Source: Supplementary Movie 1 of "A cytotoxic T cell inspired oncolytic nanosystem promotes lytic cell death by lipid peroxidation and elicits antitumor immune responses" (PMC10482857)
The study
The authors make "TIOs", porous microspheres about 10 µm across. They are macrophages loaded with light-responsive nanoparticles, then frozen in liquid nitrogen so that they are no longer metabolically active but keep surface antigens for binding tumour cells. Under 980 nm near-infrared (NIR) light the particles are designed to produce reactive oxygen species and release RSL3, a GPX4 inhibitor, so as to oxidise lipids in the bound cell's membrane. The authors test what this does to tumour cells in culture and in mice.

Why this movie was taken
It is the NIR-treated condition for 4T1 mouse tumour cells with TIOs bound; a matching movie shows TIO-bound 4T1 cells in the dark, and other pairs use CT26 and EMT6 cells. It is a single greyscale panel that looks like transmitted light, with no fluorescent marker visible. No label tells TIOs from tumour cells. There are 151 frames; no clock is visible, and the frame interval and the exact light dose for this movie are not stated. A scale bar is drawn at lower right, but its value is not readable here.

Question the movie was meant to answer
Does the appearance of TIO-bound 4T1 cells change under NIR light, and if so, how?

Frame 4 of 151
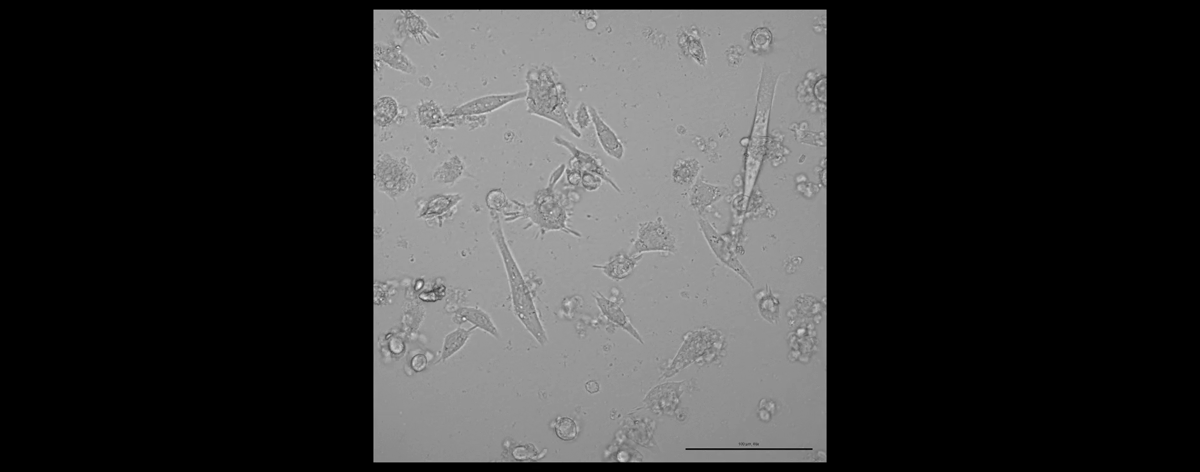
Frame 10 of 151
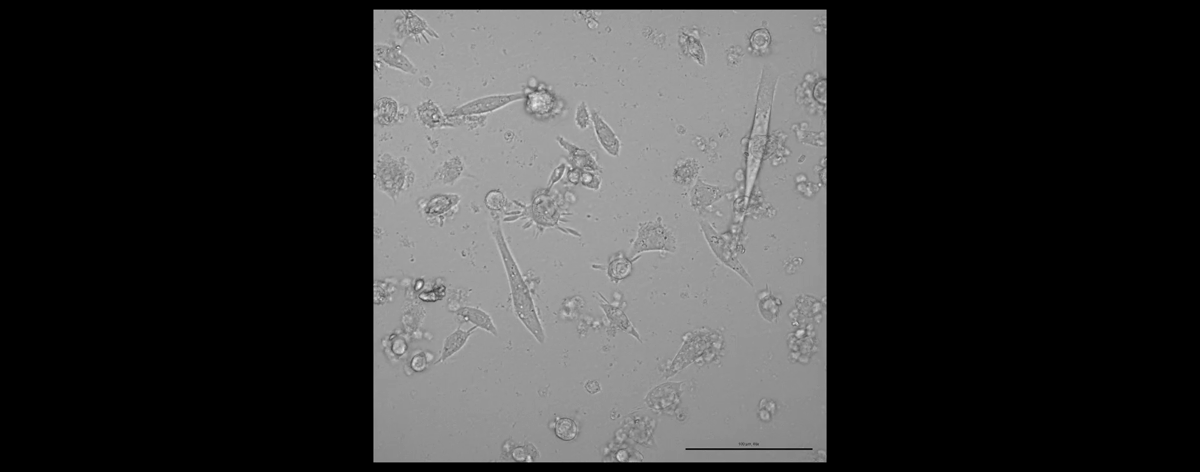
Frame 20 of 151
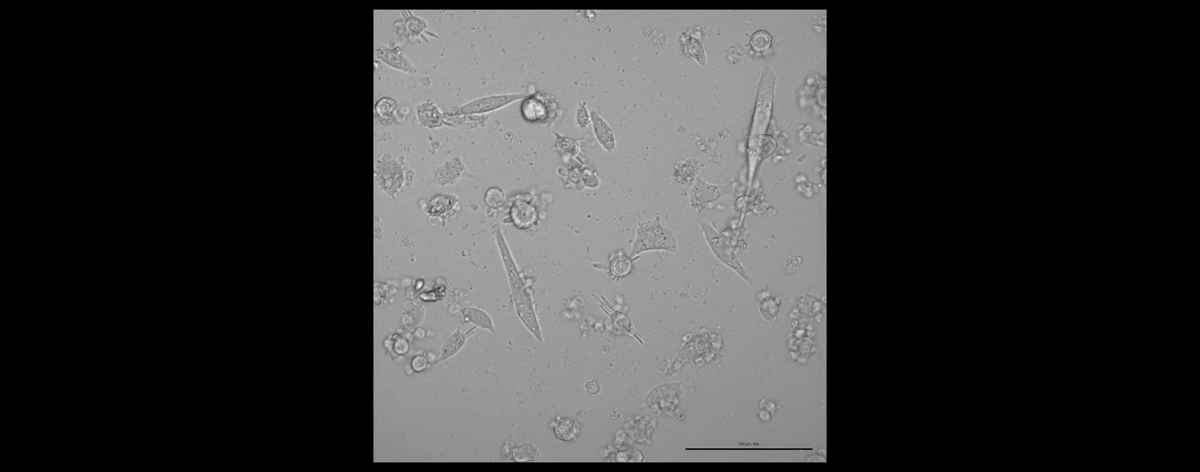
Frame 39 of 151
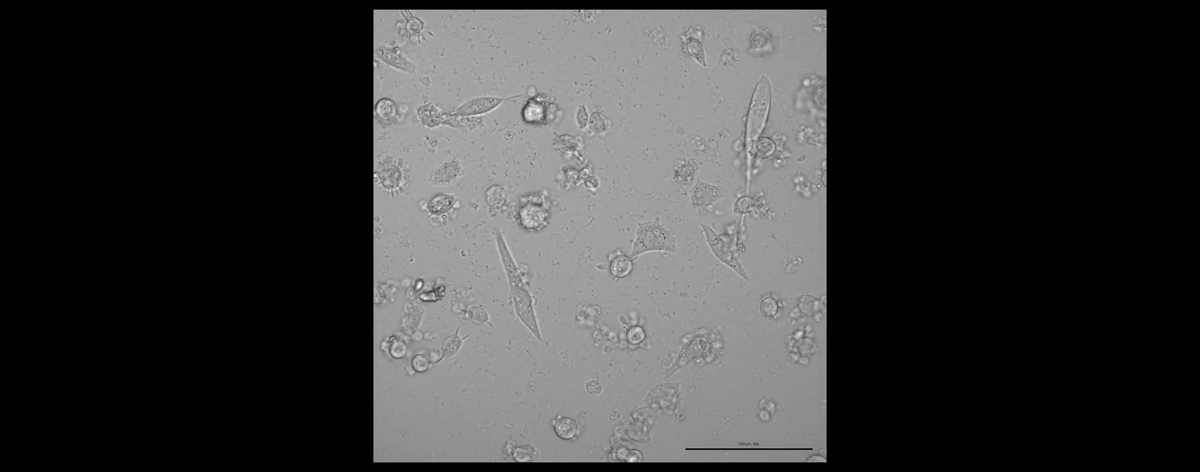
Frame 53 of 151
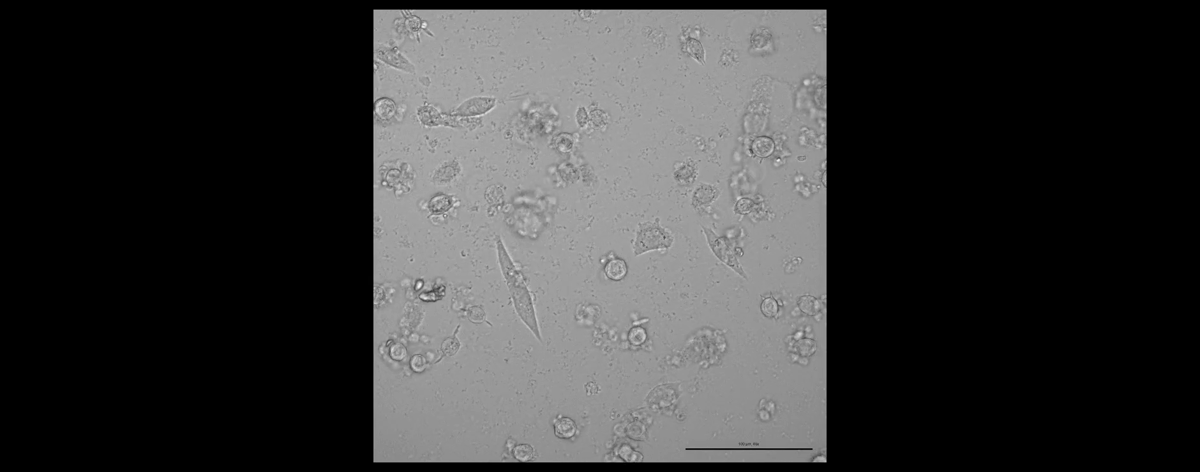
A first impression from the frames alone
Fine granules accumulate on bare substrate before most lysis, then stay. Frames show: the open substrate is sparsely dotted at frame 1 and clearly more densely and evenly speckled by about frames 31-48. Much of the gain precedes the frame 45-47 lysis burst, and later lyses add little visible. Earlier notes record little change in the dark 4T1 movie and no increase in the NIR-treated EMT6 movie. Inference: the granules are more likely an early product (shed vesicles, TIO or nanoparticle fragments, or a light- or heat-induced precipitate) than debris from dead cells. An even spread away from cells favours settling from the medium over deposition along retraction tracks. Particles released early could also carry RSL3 or oxidant beyond bound TIOs.

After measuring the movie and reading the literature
Fine specks rain onto one dish throughout
In one of three light-treated dishes of tumour cells, specks about a micrometre across collect on the bare glass, roughly sixfold over the film and with no jump when cells burst; what they are and whether light makes them is untested, and stray particles settling in that one dish is the simplest account.

The specks are real, in one of six movies. On ground no cell touches in any frame, dark spots rise from 130 at frame 3 to 451 at 44, 591 at 65 and 936 at 151, and all 50 blocks of bare ground gain them. The stage barely moves and old debris keeps its contrast, so focus cannot create the rise; most specks stay where they land.

Untested, and untestable here: what the specks are and whether light causes them. There is no label, no second NIR-treated 4T1 dish and no film without cells or TIOs.

Two details of the first reading change. Accumulation does not finish by frames 31-65: only 41% has happened by frame 44 and 59% by 65, along a saturating curve with a time constant near 92 frames. And the spread is uneven, thinner at lower right.

That most specks are not debris of burst cells is supported. The rate does not jump at the frame 45-47 burst. Ground within 60 px of three bursting cells gains about twice as fast as distant ground, but did so beforehand and slowed during the burst. Ground that cells uncovered after frame 50 carries about half the specks of never-covered ground (74 against 148 per 10,000 px), as expected if specks fall from above.

An early light-induced product is weakly supported. The dark 4T1 dish stays clean, as it predicts, and small rises occur in both other NIR movies but no dark one. Yet those are 9 and 3 specks per 10,000 px, against 122 here, though TIO-bound cells swell and die there too. The counter would have seen more: planted speckle was detected in five of five movies. This dish was also several-fold dirtier at frame 5.

My best explanation, about 55%, is stray particles settling in this dish. Review stills of NIR-treated EMT6 reach 150 min, suggesting one minute per frame; a 1.5-hour time constant suits dense micrometre clumps better than membrane vesicles. That is inference. Shedding by light-struck TIOs stays at about 20%; the authors' count of whole TIOs under light would miss fine fragments. Vesicles, at about 9%, would fit the faster gain near dying cells.

The paper does not mention the specks in the text, figures or supplements examined. Its Transwell result argues against a strong far-reaching product. Particle settling in culture dishes is well described (PMC3012653). This is a single-dish observation of low interest until cell-free TIOs are filmed with and without NIR.

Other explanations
1. NIR makes TIOs shed nanoparticle clumps or fragments early (about 20%). For: NIR 4T1 yes, dark 4T1 no; starts before most lysis; small rises in 2 of 2 other NIR movies and 0 of 3 dark. Against: those rises are +9 and +3 per 1e4 px against +122, though TIO-bound cells die there too; dish dirty at frame 5. The authors' TIO counts are unchanged over light cycles, but count whole ~10 um bodies and would miss fine loss.
2. Vesicles shed by stressed 4T1 cells (about 9%). For: higher gain within 60 px of three dying cells, already before they burst. Against: density over the field nearly flat with distance to any cell; vesicles settle slowly (inference).
3. Light- or heat-driven precipitate (about 6%). For: fitted ramps often slow (251 of 517 spots at 40 frames or more), but the traces are crowded. Against: not comparable in 2 of 2 other NIR dishes; authors report only a few degrees of warming; late-exposed ground should not lag.
4. Lysis debris as main source (about 5%): no jump at frames 45-47; later lyses may contribute.
5. Contaminating microbes (about 4%): the dirty start and slight clumping would fit; exponential growth fits worst and the rate falls. Not identifiable at this resolution.
6. Focus, drift or compression (about 1%): excluded as main cause.

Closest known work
Nearest opened: PMC3012653 (passages), the ISDD model and measurements of nano- and microparticles and clumps reaching the dish floor by sedimentation and diffusion. Same: gradual delivery of suspended particles to the floor. Differs: known particles, no light-triggered carrier or dying cells. Left as new: only that such specks appear in 1 NIR movie of TIO-bound cells, unreported by the authors; no mechanism.
PMC10987646 (opened, passages): ferroptotic macrophages bleb and balloon, then rupture via NINJ1. Same: lipid-peroxidation lysis; no widespread substrate granules in the passages read.
PMC6617631 (opened, passages): living RAW264.7 carriers releasing doxorubicin under NIR by heating; no granule deposition in the passages read.
Abstract openings only, not opened: PMC8580436 (gold particle settling in media), PMC10776584 and PMC10914999 (cryo-shocked cell carriers), PMC8448080 and PMC5533874 (vesicle shedding).

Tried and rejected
Focus and drift: rejected. Threshold choice: rise at -2, -3, -4 and -6. Blind counter in other movies: rejected in 5 of 5 by injection. Lysis as main source: no step globally or near three bursting cells. Exponential growth: poor fit. An early rate peak at frames 20-35, which I first counted for light release, is not significant and is dropped. Single-spot onset (sudden landing versus slow growth): inconclusive because neighbours crowd the 3-px window. Lysed cells were not counted frame by frame.

